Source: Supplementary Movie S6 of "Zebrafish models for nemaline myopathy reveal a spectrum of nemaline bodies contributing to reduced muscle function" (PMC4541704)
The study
Nemaline myopathy is a congenital muscle weakness defined by rod-shaped (nemaline) bodies in skeletal muscle. The authors film fluorescent actin in muscle of living zebrafish, either overexpressing normal or mutant human skeletal muscle actin (ACTA1) or with a muscle gene knocked down by morpholino, to ask where such bodies come from and how they behave.

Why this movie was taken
It is the control for a matching film of the same line injected with a morpholino against actc1b, a zebrafish actin gene. This embryo is Tg(ACTA1wildtype-eGFP)low, with low expression of wild-type human ACTA1 fused to eGFP, without the morpholino. Green is ACTA1-eGFP in muscle. Single panel, lateral view, anterior to the left; each frame is a maximum projection of a confocal stack. The printed clock runs from 31.0 to 48.0 hours post-fertilization over 35 frames, which implies about 30 min per frame, although the legend says 10 min. Part of the first frame is black, with no image there. No scale bar is visible.

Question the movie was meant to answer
How is ACTA1-eGFP distributed in the muscle of a control embryo over this period, and does that distribution change?

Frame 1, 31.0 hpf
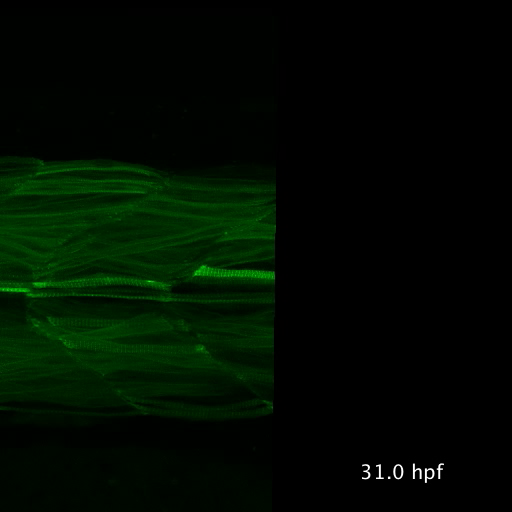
The trunk muscle of this embryo is already built and probably contractile, with tagged actin sitting mostly where thin filaments belong. Zebrafish trunk muscle is divided into chevron-shaped myotomes, and each fibre spans one segment, anchored at both ends to the connective tissue of the myosepta. Inside a fibre, actin thin filaments extend from Z-discs and slide past myosin, pulling on those anchors. ACTA1-eGFP can join these filaments alongside the fish's own actins, so it reports both filament order and any actin that collects elsewhere. This embryo keeps its actc1b supply, so it sets the baseline for whether low wild-type ACTA1-eGFP alone stays in sarcomeres or forms bodies.

At 31 hpf, several fibres show regular cross-striations, clearest in the strongly labelled ones near the dorsoventral midline, where the horizontal myoseptum lies; these may be slow fibres or muscle pioneers, though no marker here identifies them. Expression differs between fibres, and the fainter ones appear as continuous longitudinal strands. Brighter spots lie along the oblique myosepta and at some fibre ends. They could be filaments concentrated at attachments, overlapping fibre tips in the projection, or small actin accumulations. No rods stand out along the fibre interiors. The more posterior myotomes were not imaged at this time.

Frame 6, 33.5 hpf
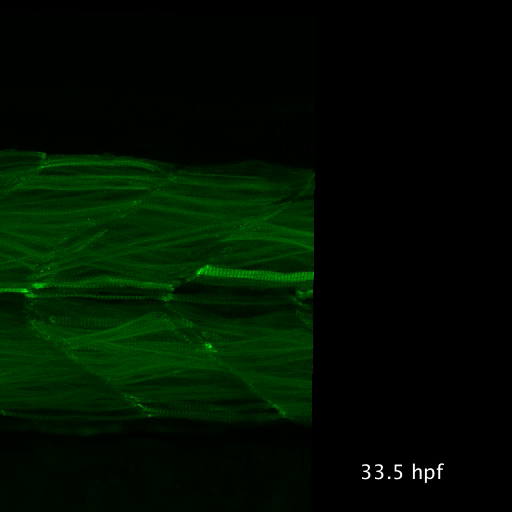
The myofibrils hold their arrangement over these 2.5 hours while the balance of tagged actin between fibres shifts. Muscle signal rises by roughly a fifth to a quarter, most of it among the smooth ventral strands, but the strongly labelled midline fibre dims by about 10%. Opposite changes in one field argue against a simple gain change. The strands are probably deeper fast fibres accumulating ACTA1-eGFP, although a deeper focus would also favour them. The midline fibre keeps its cross-striations up to its anterior end, so its ACTA1-eGFP is still in registered sarcomeres. Its stripe spacing widens by about 4%, so the sarcomeres may be stretched slightly.

One ventral septal spot at a fibre end becomes compact and brightens by more than half by about 32.5 hpf, then persists. Thin filaments may be accumulating where the fibre anchors and transmits force, but a small actin aggregate would look similar. The striated fibre leading to it loses stripe contrast while the strands around it brighten, so overlap, depth or actin loss could each explain the change. No rods appear along fibre interiors. The myotomes deepen by about 3%, consistent with growth. The posterior fibre ends now visible near the midline entered the field with tissue drift, so they need not be new.

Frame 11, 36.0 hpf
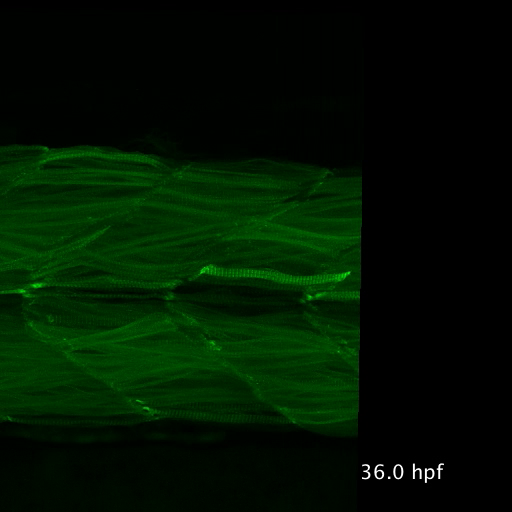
The midline fibre keeps its sarcomeres in register as its segment grows. With its posterior end now in view, the fibre is striated along its whole length and tapers to a point, probably where it anchors to the next myoseptum. Successive myosepta separate by roughly 4-5% along the midline and the myotomes deepen by about 3%, so the trunk is growing both ways. A fibre in a lengthening segment must stretch its sarcomeres or add new ones. In the anterior part of this fibre, stripe spacing has widened by about 6% since 31.0 hpf, roughly matching the spread of the septa. Stretch may therefore account for most of the lengthening so far, though a change of tilt could contribute. The fibre was nearly straight and bows gently by about 35 hpf, perhaps from local slack or pressure from neighbours, without losing its striations. It dims by nearly a tenth while the muscle around it brightens slightly.

The ventral fibre-end spot loosens into fainter granules and loses more than half its excess signal. That weakens the case for a stable aggregate and favours dynamic actin at the attachment, although a shift in depth could also dim it. Short bright patches persist at the ventral end of the more anterior myoseptum, so attachments remain the main sites of concentrated actin. Fibre interiors still show no rods. A faint branching cell appears above the dorsal muscle edge at about 35.5 hpf.

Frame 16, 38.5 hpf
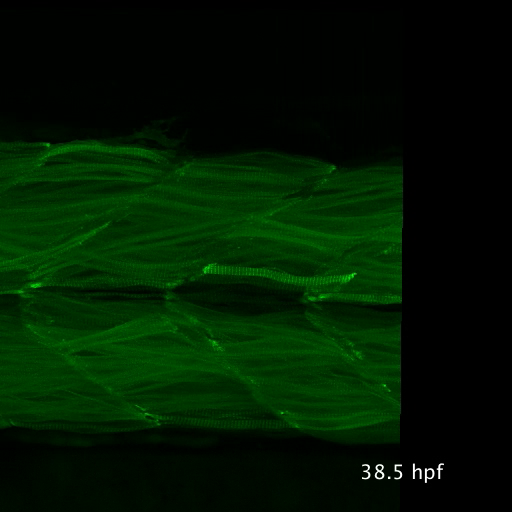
The myotomes now grow mainly in depth while the fibres keep their tagged actin in sarcomeres. Their dorsoventral height increases by roughly 4%, but midline myosepta separate by only 0-2%. Deepening could come from added fibres, thicker fibres or the chevrons changing shape; fibres cannot be counted here. Muscle signal rises by another tenth while the bowed midline fibre dims by about as much, so expression across the muscle is becoming more even, if depth has not changed. That fibre and the next one posteriorly stay striated, so more ACTA1-eGFP in the muscle is not visibly disrupting filament order.

Attachments are the changing sites. A small spot near the ventral end of one myoseptum becomes distinct by about 36.5 hpf and persists, and the dorsal tip of that segment boundary brightens gradually. The granules where a ventral fibre inserts just below the midline brighten briefly near 37 hpf and then fade, and the fibre's striations weaken a little. Because neighbouring muscle brightens, that loss is local: actin turnover, or strands overlying the fibre, could explain it. The two bright patches anchoring the posterior midline fibre also begin to dim. These foci probably reflect filaments concentrated at myotendinous junctions, though small aggregates cannot be excluded. Fibre interiors remain free of obvious rods.

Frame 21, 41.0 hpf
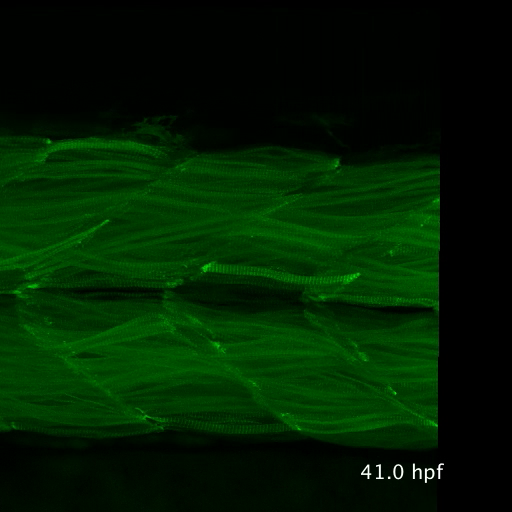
The midline fibre now seems to grow by adding sarcomeres. Its ends separate by about 4% while the midline myosepta separate by only about 1%, so the fibre outgrows that measure of its segment. Its stripe spacing narrows by about 3% at the same time. A longer fibre with slightly shorter sarcomeres must contain more of them, probably two or three beyond the forty or so present at 36.0 hpf. In other muscle new sarcomeres are usually added near fibre ends; this view does not show where. Striations stay regular throughout. The next midline fibre is now in view almost to its posterior end and is striated along that length.

Muscle signal rises by a further tenth to its highest level so far, without collecting inside fibres. Foci on the ventral myosepta persist and move with the septa, as expected if the actin is held at fibre ends. One at a ventral septal tip brightens by nearly half. The bright patch where the posterior midline fibre anchors loses about two thirds of its excess signal, while the fibre beside it keeps its brightness and striations. Actin at that junction may be turning over or redistributing, but a small depth change could also dim it. The foci on a more posterior dorsal septum are partly newly imaged, so they need not be new. Fibre interiors still lack obvious rods.

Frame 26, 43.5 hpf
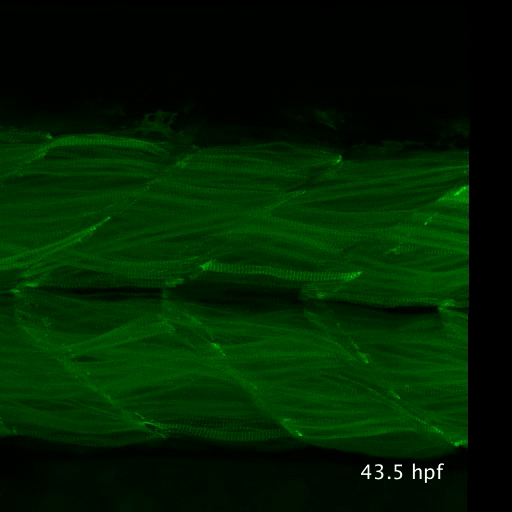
The myotomes deepen by a further 4-5% while lengthening little, and the tagged actin stays in the same places. The midline fibre gradually loses part of its bow as its ends separate by about 1-2%. The small elongation, or less pressure from neighbours, could take up its slack without needing many new sarcomeres. Its stripe spacing hardly changes and its striations stay in register throughout.

The rise in muscle signal has ended: it falls by nearly a tenth, and the midline fibre dims by about a fifth. Bleaching or a depth change may contribute, but uniform bleaching would not dim one fibre more than its neighbours. Septal foci change individually. Two on the ventral septa lose roughly 40%, whereas one at a ventral septal tip brightens to a maximum at about 42.5 hpf and remains prominent. That focus stays at the tip and sends no rod into a fibre, so concentrated attachment filaments remain likely, though a small growing aggregate is possible. More of the posterior myotome has entered view: a dorsal septal focus can now be followed into a striated fibre, and the strongly labelled fibre above it is also striated. This strengthens the case that these foci are attachment sites of ordered fibres; their apparent increase is largely new field. Fibre interiors still show no obvious rods.

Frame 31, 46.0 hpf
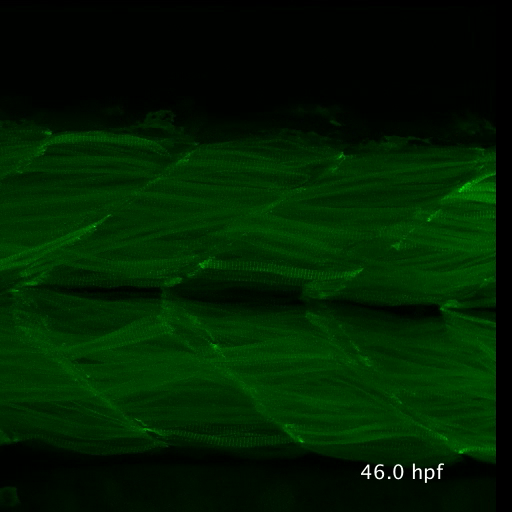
The myotomes keep deepening while the tagged actin stays in sarcomeres and at attachments, so continued growth is not driving it into bodies. The segments gain about 4-5% in dorsoventral height, but the midline myosepta separate by only about 1%. Fibre thickening or addition, or chevron reshaping, remains possible.

The midline fibre lengthens by another 1-3% at nearly constant stripe spacing, so it has probably added about one more sarcomere. It stays striated to its tapered posterior end, although it dims. Its posterior neighbour beside the horizontal myoseptum dims by about a quarter and loses about half its stripe contrast by 46.0 hpf, while the muscle as a whole dims by only a tenth. Uniform bleaching is therefore too small an explanation; loss of focus on that fibre, or falling tagged actin, is likelier, and local disorder cannot be excluded.

Most ventral septal foci weaken; the one at a ventral septal tip stays bright, and none detaches into a fibre. In the newly imaged posterior segment, the dorsal foci keep their brightness as the muscle dims, and short dashes appear between them from about 45 hpf. They line up along one oblique myoseptum, with striated fibres starting directly behind them. This fits actin concentrated at myotendinous junctions, though small aggregates there cannot be excluded. Fibre interiors still show no obvious rods.

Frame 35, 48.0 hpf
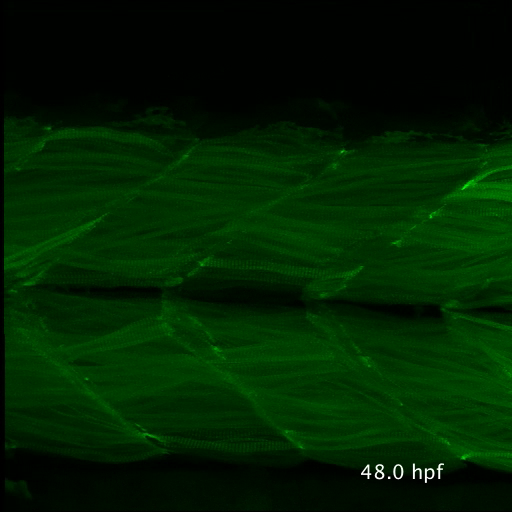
The muscle ends the film as it began, with ACTA1-eGFP in striated fibres and at their attachments, while its myotomes keep deepening. They gain nearly another 4% in dorsoventral height as the midline myosepta stay at nearly constant spacing. The midline fibre also keeps its length, its stripe spacing and its register, so it has no visible need for further sarcomeres in these two hours. Its brightness changes little and is now only about a fifth above the surrounding muscle. Its posterior neighbour still shows faint periodic striation, which favours dimming over sarcomere breakdown.

The posterior dorsal myoseptum changes most: its foci brighten by roughly 20-35% while the surrounding muscle does not, and the thin beaded line linking them becomes a little clearer, still in step with the fibre ends. Thin filaments may be aligning along maturing myotendinous junctions, though a small depth shift could sharpen the boundary too. Growing rods would be expected to project into fibres, and none visibly does.

Low wild-type ACTA1-eGFP with actc1b intact therefore produces no obvious nemaline bodies by 48 hpf, although small aggregates at septa cannot be excluded without a Z-disc marker such as α-actinin.

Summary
Each trunk fibre spans one myotome and pulls on myosepta at its ends through actin thin filaments organised in sarcomeres. At 31.0 hpf this system is already assembled: ACTA1-eGFP forms regular cross-striations in the strongly labelled fibres, while septa and fibre ends carry small foci. Tagged actin then evens out between fibres. Muscle signal rises by about 60% to 41.0 hpf and falls by about a fifth by 48.0 hpf, while the brightest midline fibre dims from about three times the surrounding muscle to 1.2 times. That fibre stays in register throughout. Between 36.0 and 46.0 hpf it lengthens by about a tenth at nearly constant stripe spacing, so it probably adds about four sarcomeres; before 36.0 hpf its sarcomeres seem to have been stretched. The myotomes deepen by nearly 30% over the film, while midline septa separate by roughly a tenth or less, so growth is mainly dorsoventral in this view. Added fibres, thicker fibres or chevron reshaping could each contribute. Septal foci change individually: one loosens by 36.0 hpf, one at a ventral septal tip is brightest at about 42.5 hpf, several fade from 43.5 hpf, and those on a posterior dorsal septum become linked by a beaded line from about 45 hpf. Probably they mark filaments at myotendinous junctions.

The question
ACTA1-eGFP is distributed mainly along fibres, with clear striation where signal is strong, and in foci at myosepta and fibre ends. This pattern persists from 31.0 to 48.0 hpf, while relative brightness between fibres changes. No obvious rods appear in fibre interiors. In the matching actc1b morpholino film, by contrast, bright puncta crowd the septa and fibre interiors at 38.5 and 42.5 hpf. The frames at 36.0, 41.0, 43.5 and 48.0 hpf show the control pattern best; posterior myotomes were not imaged at 31.0 hpf. The movie answers the question clearly for large-scale distribution, but only partly for small bodies. A projection without a Z-disc marker cannot exclude small aggregates at septa, and one embryo cannot show how typical this is.

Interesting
Cells at the dorsal edge of the muscle show a reticular signal, first visible at about 35.5 hpf and more extensive at 48.0 hpf. They could be autofluorescent xanthophores, which are commoner dorsally, but another study could detect that autofluorescence only after 40 hpf [PMC10997200], so other cells expressing the transgene remain possible. Spectral imaging of non-transgenic siblings and a xanthophore marker would test this.

The brightest midline fibre dims while the rest of the muscle brightens until 41.0 hpf. Neither bleaching nor a gain change alone can do both, so reporter expression may fall in this fibre, or its tagged actin may be lost or diluted, as other fibres accumulate more. A depth shift remains possible, so confidence is moderate. Slow-fibre staining, full-stack quantification and photoconvertible ACTA1 would separate these.

The midline fibre appears to stretch first and add sarcomeres afterwards, though the septa beside it have nearly stopped separating. Confidence is good for the addition after 36.0 hpf, because length rises without wider stripes, and low for the earlier stretch, which tilt could mimic. Photobleaching marks along the fibre would show whether new sarcomeres enter at its ends.

